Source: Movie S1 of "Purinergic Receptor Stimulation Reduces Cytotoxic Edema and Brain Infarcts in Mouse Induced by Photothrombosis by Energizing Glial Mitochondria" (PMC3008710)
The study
The authors clot small blood vessels in the cortex of living, anaesthetised mice by photothrombosis (Rose Bengal dye injected into the tail vein, then 543 nm light), image the cortex through a cranial window, and test whether a purinergic P2Y1 receptor agonist and astrocyte mitochondrial metabolism affect the injury.

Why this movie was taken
It follows living cortex near the boundary of an ischemic core. Astrocytes express GFP (green; GFAP-GFP transgenic mice in the study), and loss of GFP fluorescence is used in the study as a sign of cell lysis. Single panel, one confocal z-plane, 40x objective. The caption mentions no drug treatment. Time after clotting, frame interval and scale are not given, and there is no printed clock or scale bar. The dark areas in the frames are not identified by a label.

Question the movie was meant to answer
What, if anything, happens over time to the size, shape and fluorescence of GFP-expressing astrocytes near the edge of an ischemic region?

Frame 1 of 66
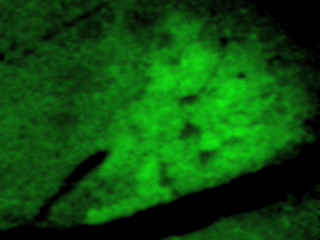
Astrocytes in living mouse cortex are being filmed here through the GFP in their cytoplasm. Cortical astrocytes normally tile the tissue with finely branched territories and press endfeet against vessels. There they take up potassium and glutamate, and move the accompanying water, using ion gradients that depend on ATP. Clotting cuts off oxygen and glucose. When the pumps fail, sodium, chloride and water are expected to enter and swell the cells, and if the membrane ruptures, soluble GFP should escape. The movie therefore tests whether astrocytes near the core keep their volume and their membrane integrity.

At this moment many astrocytes still hold GFP, so a large share of membranes are probably intact. Signal is strongest in a broad, nearly continuous patch and weaker in the neighbouring tissue. That difference could reflect expression, depth in the single optical plane, or injury already under way. Processes merge into a felt-like mass, so individual cells and any early swelling cannot be judged yet. The wide GFP-free band and the tapering branch beside it are probably vessels, with astrocytes abutting their edges; the small gaps may be neuronal bodies or capillaries. Nothing here shows whether blood is flowing, or which side faces the core.

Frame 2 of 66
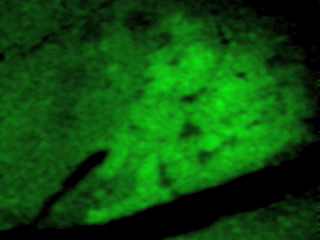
The astrocytes show no clear change in volume or GFP content over this interval. The bright patch keeps its extent and brightness, and the tissue still meets the large presumed vessel along the same border, so there is no sign yet of widespread membrane rupture or of swelling large enough to move the tissue.

The small differences lie among the GFP-free gaps. A thin unlabelled line that ran from one central gap toward the edge of the patch has mostly faded, leaving a short stub, while a small gap elsewhere in the patch has become clearer. A slight shift in depth would explain both, since it would move narrow structures into or out of the single optical plane. The line's slender, continuous course suggests that at least this gap belongs to a capillary rather than a neuronal body. Astrocytes swelling against the capillary could also hide it, but one step cannot separate that from tissue movement.

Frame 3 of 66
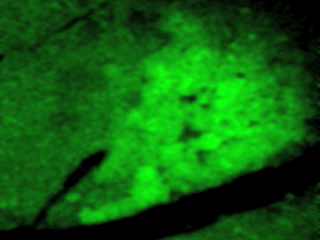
The astrocytes in the bright patch still hold their GFP, so lysis is not evident, but their outlines are beginning to look different. Beside the large presumed vessel, the felt-like texture gives way to blunt, rounded GFP-filled profiles, and the elongated gap next to them has largely closed. Swollen astrocyte bodies or endfeet would look like this, since water entry rounds a cell and fills neighbouring space. That is a guess for now.

The cells have probably not gained GFP. Signal rises by about a fifth to a quarter in a single step, in the dimmer tissue beyond the branch and across the vessel almost as much as in the patch, which points to a change in imaging and perhaps a pause in recording. The rounding may therefore have taken longer than one step. A depth shift remains a strong rival: a thin unlabelled line far from the patch becomes more continuous while other small gaps fade, and the large vessel's nearly fixed border rules out only much sideways movement. If the rounded profiles persist and enlarge, swelling becomes the better explanation.

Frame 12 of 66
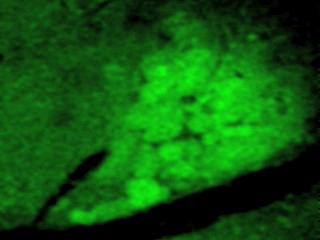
The astrocytes in the bright patch now look more like swollen cells. What was felt-like has resolved into rounded, GFP-filled lobes pressed together, and the central gap has narrowed from a triangle into thin clefts between them. The profile beside the large presumed vessel persists but has become squatter and rounder rather than clearly larger. Water entering as ion pumps fail would probably produce this rounding and crowding.

The strip of astrocyte tissue along that vessel, and a small profile near the branch, shift progressively away from the patch, while the vessel border and the branch tip barely move. Expanding tissue could push them, but a slow depth drift through obliquely cut structures could do the same.

Two bright profiles in the patch, one beside the central gap and one farther into the patch, abruptly lose a third to a half of their signal in the same step near frame 10, while the tissue around them and the vessels stay the same. Membrane rupture releasing soluble GFP would probably look like this, and a general focus shift would not. Each site partly regains signal within about three frames, perhaps as neighbouring cells spread into the space. The rest of the patch dims only slightly, so widespread lysis is not evident.

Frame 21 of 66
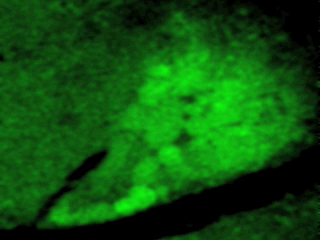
The astrocytes near the large presumed vessel are now separating into distinct rounded bodies, but they are not clearly enlarging. A short chain of round, GFP-filled profiles links the central gap to the vessel, standing out partly because the tissue around them has dimmed. Swollen, rounded cells with retracting or diluted fine processes would probably look like this, as would soma-level structures drifting into the plane.

The bright profile at the vessel wall flattens into two lobes, while the strip beside it slides into the fork with the branch, mostly in the first half of the interval. The vessel border and branch tip stay nearly fixed, so simple sideways drift is unlikely; local expansion or a depth change remains possible.

Elsewhere the patch dims modestly, and lobes bordering the central gap blend back into textured tissue, weakening the earlier impression of swelling across the whole patch. The dimming is gradual and no profile abruptly empties, so dilution, focus drift or bleaching fits as well as slow leakage; lysis remains unproven.

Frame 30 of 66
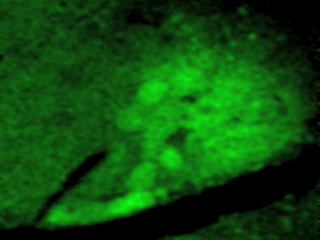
Astrocyte rounding now appears along the patch margin facing the dimmer tissue, as well as beside the large presumed vessel. An irregular lobe there becomes a smooth, broad oval while keeping its GFP, and a paler neighbour bulges from the margin late in the interval. The oval smooths without clearly growing in cross-section, so rounding is better supported than net water gain. The small bright profile beside it fades only near the end and could have merged, moved out of plane or lost GFP.

The round body near the central gap keeps roughly its size but stands out more as surrounding GFP falls, as does tissue near the branch tip. Fine processes are probably thinning, diluting or leaving the plane; selective leakage from them is also possible.

The central gap widens in a single step near frame 23, because the lobe that had bulged into it loses about half of its signal while the round body next to it and the rest of the patch do not change. A swollen lobe that crowded the gap and then ruptured would probably do this; sudden local withdrawal from the plane is possible. Part of the site refills with GFP over the following frames, perhaps as a neighbour spreads into it, but the lower part stays dark.

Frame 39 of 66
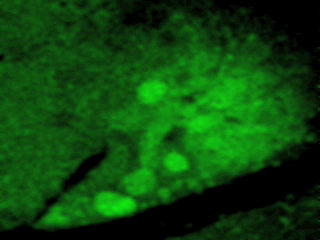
Several astrocytes now stand alone as smooth, GFP-filled ovals, consistent with rounding cell bodies whose membranes still hold. The elongated profile at the vessel wall shortens and thickens, mostly in a quick first step, and ends as a compact oval nearer the fork. Its shortening suggests that rounding redistributes volume, so the thicker outline alone does not prove water gain. The oval at the patch margin keeps its size and GFP. The round body by the central gap also changes little in size, though a thicker GFP-bearing strand persists beside it.

One broad lobe next to the margin oval does not survive. It holds steady until frame 36, then loses more than half of its signal within two steps, leaving a dark hollow between neighbours that keep their brightness. Such a local, sudden loss beside intact cells fits membrane rupture better than bleaching or a general focus shift.

The paler bulge noted earlier loses its outline and fades into textured tissue, so it was not lasting swelling. Gradual dimming of fine processes could reflect dilution, leakage or movement out of plane. The presumed branch pinches near its base, possibly under pressure from swollen astrocytes, though a depth shift could look the same.

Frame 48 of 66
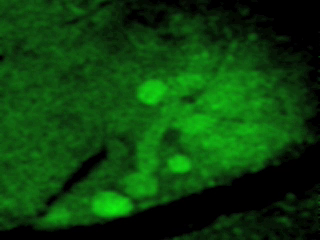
The most distinct astrocytes keep rounding without clear enlargement, and their retained GFP argues against rupture of those cells. The body at the vessel wall loses its lobed form and becomes a smooth, even oval, while the one at the patch margin becomes more nearly circular. The body near the central gap is, if anything, slightly smaller, so continuing water gain is not evident there.

The strand beside that gap now resolves into a smooth, thick cord running from the paler round body into the patch. It is probably a main process of that cell, swollen or simply more exposed as surrounding signal falls; its continuity argues against complete fragmentation of processes.

A tiny profile at the vessel wall fades away around mid-interval, and the patch dims gradually. Leakage is possible, but a thin unlabelled line, probably a capillary, appears in the distant dim tissue and then partly fades, indicating that depth is shifting at least there.

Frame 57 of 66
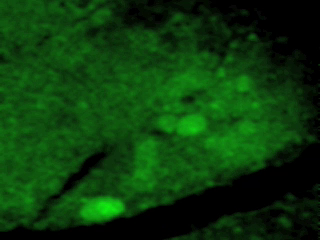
Rounded astrocytes that had stood alone are now losing their GFP one after another, which extends the earlier local losses and probably reflects membrane rupture. The first step is the least secure: the small body near the central gap, a profile in the vessel fork and a piece of the patch's far edge all drop together, while the whole field brightens by almost a tenth. A pause in recording or a change of depth could have compressed or mimicked these losses. The oval at the patch margin gives better evidence. It stays bright slightly longer, elongates, then gives way over about four steps to a faint, textured area with no further jump in the field.

Injury is not synchronous: the vessel-wall body keeps its GFP, while a lobe below the central gap becomes a smooth oval beside a paler round profile, repeating the rounding seen before the losses.

The cord separates from the patch and widens by about a fifth as its signal falls, which fits a process that swells and dilutes its GFP, or leaks slowly. The paler body at its base loses nearly half of its signal in one step near frame 56, with its surroundings unchanged, so the cord's earlier continuity did not mean lasting survival. The patch dims further, perhaps from similar losses in finer processes.

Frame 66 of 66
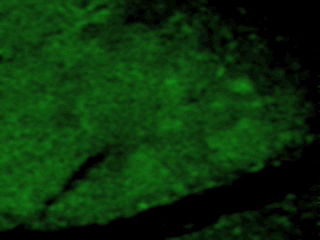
The last brightly labelled, rounded astrocytes now lose their GFP, probably because their membranes fail. The body at the vessel wall and the oval below the central gap hold their shape and signal early in the interval, then both drop between frames 59 and 60. The first leaves a small, faint remnant that fades over the next two steps; near the second, only a pale patch persists. Rounding with retained GFP was therefore a delay before loss, not lasting survival.

Their apparent simultaneity should not be trusted. The rest of the patch also falls by about a sixth in that step, far more than in any other, while the dim tissue beyond the branch keeps its brightness, so recording may have paused or depth may have jumped. Yet the vessel border and branch barely change, the losses do not reverse, and a small profile at the far margin stays labelled, so lysis remains the better reading. The cord instead broadens and fades gradually, as a slowly leaking or swelling process might, or one leaving the plane.

Overall, astrocyte bodies rounded without sustained enlargement, then lost GFP abruptly at different times. The remaining diffuse signal could come from surviving processes, residual GFP or autofluorescence.

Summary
Astrocytes keep their volume by pumping ions with ATP. When clotting cuts off oxygen and glucose, pump failure should let in sodium, chloride and water (astrocytes are known to swell when blood flow is lost [PMC8536653]), and a ruptured membrane should release soluble GFP. The movie gives no real times, so the sequence is by frame.

In frames 1–3 the astrocytes form a bright, felt-like patch beside the large presumed vessel; a brightening of the whole field at frame 3 is an imaging change. By frame 12 rounded lobes appear, and between frames 21 and 48 separate GFP-filled ovals emerge as the signal around them falls. This probably reflects bodies rounding while fine processes thin, become diluted, leak or leave the plane. Abrupt local losses of GFP begin early: two profiles near frame 10, a lobe at the central gap near frame 23 and a broad lobe by the margin oval at frames 37–38. The separate ovals follow between frames 48 and 60. By the end most of the patch is nearly as dim as its surroundings, with a few labelled profiles left. Membrane failure is the likeliest cause, although some depth drift occurred and the field jumps at frames 3, 49 and 60, perhaps because recording paused.

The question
GFP-expressing astrocytes go from merged, irregular outlines to smooth ovals, then lose fluorescence cell by cell. The shape change is clear (frames 3, 30 and 48), as is the loss of signal (frames 10, 23, 37, 49–56 and 60). Size is different: once an oval is distinct, its cross-section stays level or shrinks slightly until it is lost. Only the cord widens steadily, by about half between frames 38 and 66, while it dims. By contrast, in the study's other movie, an astrocyte distal to the core roughly doubles in cross-section and then partly shrinks while keeping its GFP. Swelling of the lobes before rupture is therefore plausible but not proven, since one plane cannot measure volume.

The movie answers the question partly. Abrupt, staggered losses beside unchanged neighbours and nearly fixed vessel borders favour lysis over bleaching. The losses at frames 49 and 60 are weaker evidence on their own because they coincide with jumps in the whole patch. Without a membrane marker, depth stack or unclotted control, rupture and its ischemic cause are inferred.

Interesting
1. Lobes and ovals hold GFP while the surrounding felt dims, then lose it abruptly at different times, and several emptied sites partly refill within a few frames. Each cell may reach its own rupture threshold, with surviving neighbours spreading into the space. The staggered losses are clear in this plane; the cause is moderately uncertain, since tissue shifting through the plane could also refill a site. Fast z-stacks with sparse labelling and a membrane-impermeant dye would test it.

2. The patch ends close to the brightness of the dimmer tissue beyond the branch, which loses only about a fifth of its signal after frame 3. That tissue may have been injured before filming, or may simply express little GFP, leaving mostly autofluorescence. Tissue across the large vessel instead fades gradually by about three-quarters, keeping a few bright points, so loss is not confined to the patch. Confidence in the cause is low. Pre-clot imaging, spectral separation and later dye uptake would distinguish these.

3. The presumed branch narrows, though a large part of this comes with the field jump at frame 3, while the profile along the large vessel shortens into an oval. Astrocytes may press on the vessel as their perivascular contacts retract (endfoot swelling does accompany arteriolar constriction in spreading depression [PMC6594042]), or the plane may have shifted. The interpretation is weak. A plasma dye, an endfoot marker such as aquaporin-4, and z-stacks would test vessel calibre and contact.

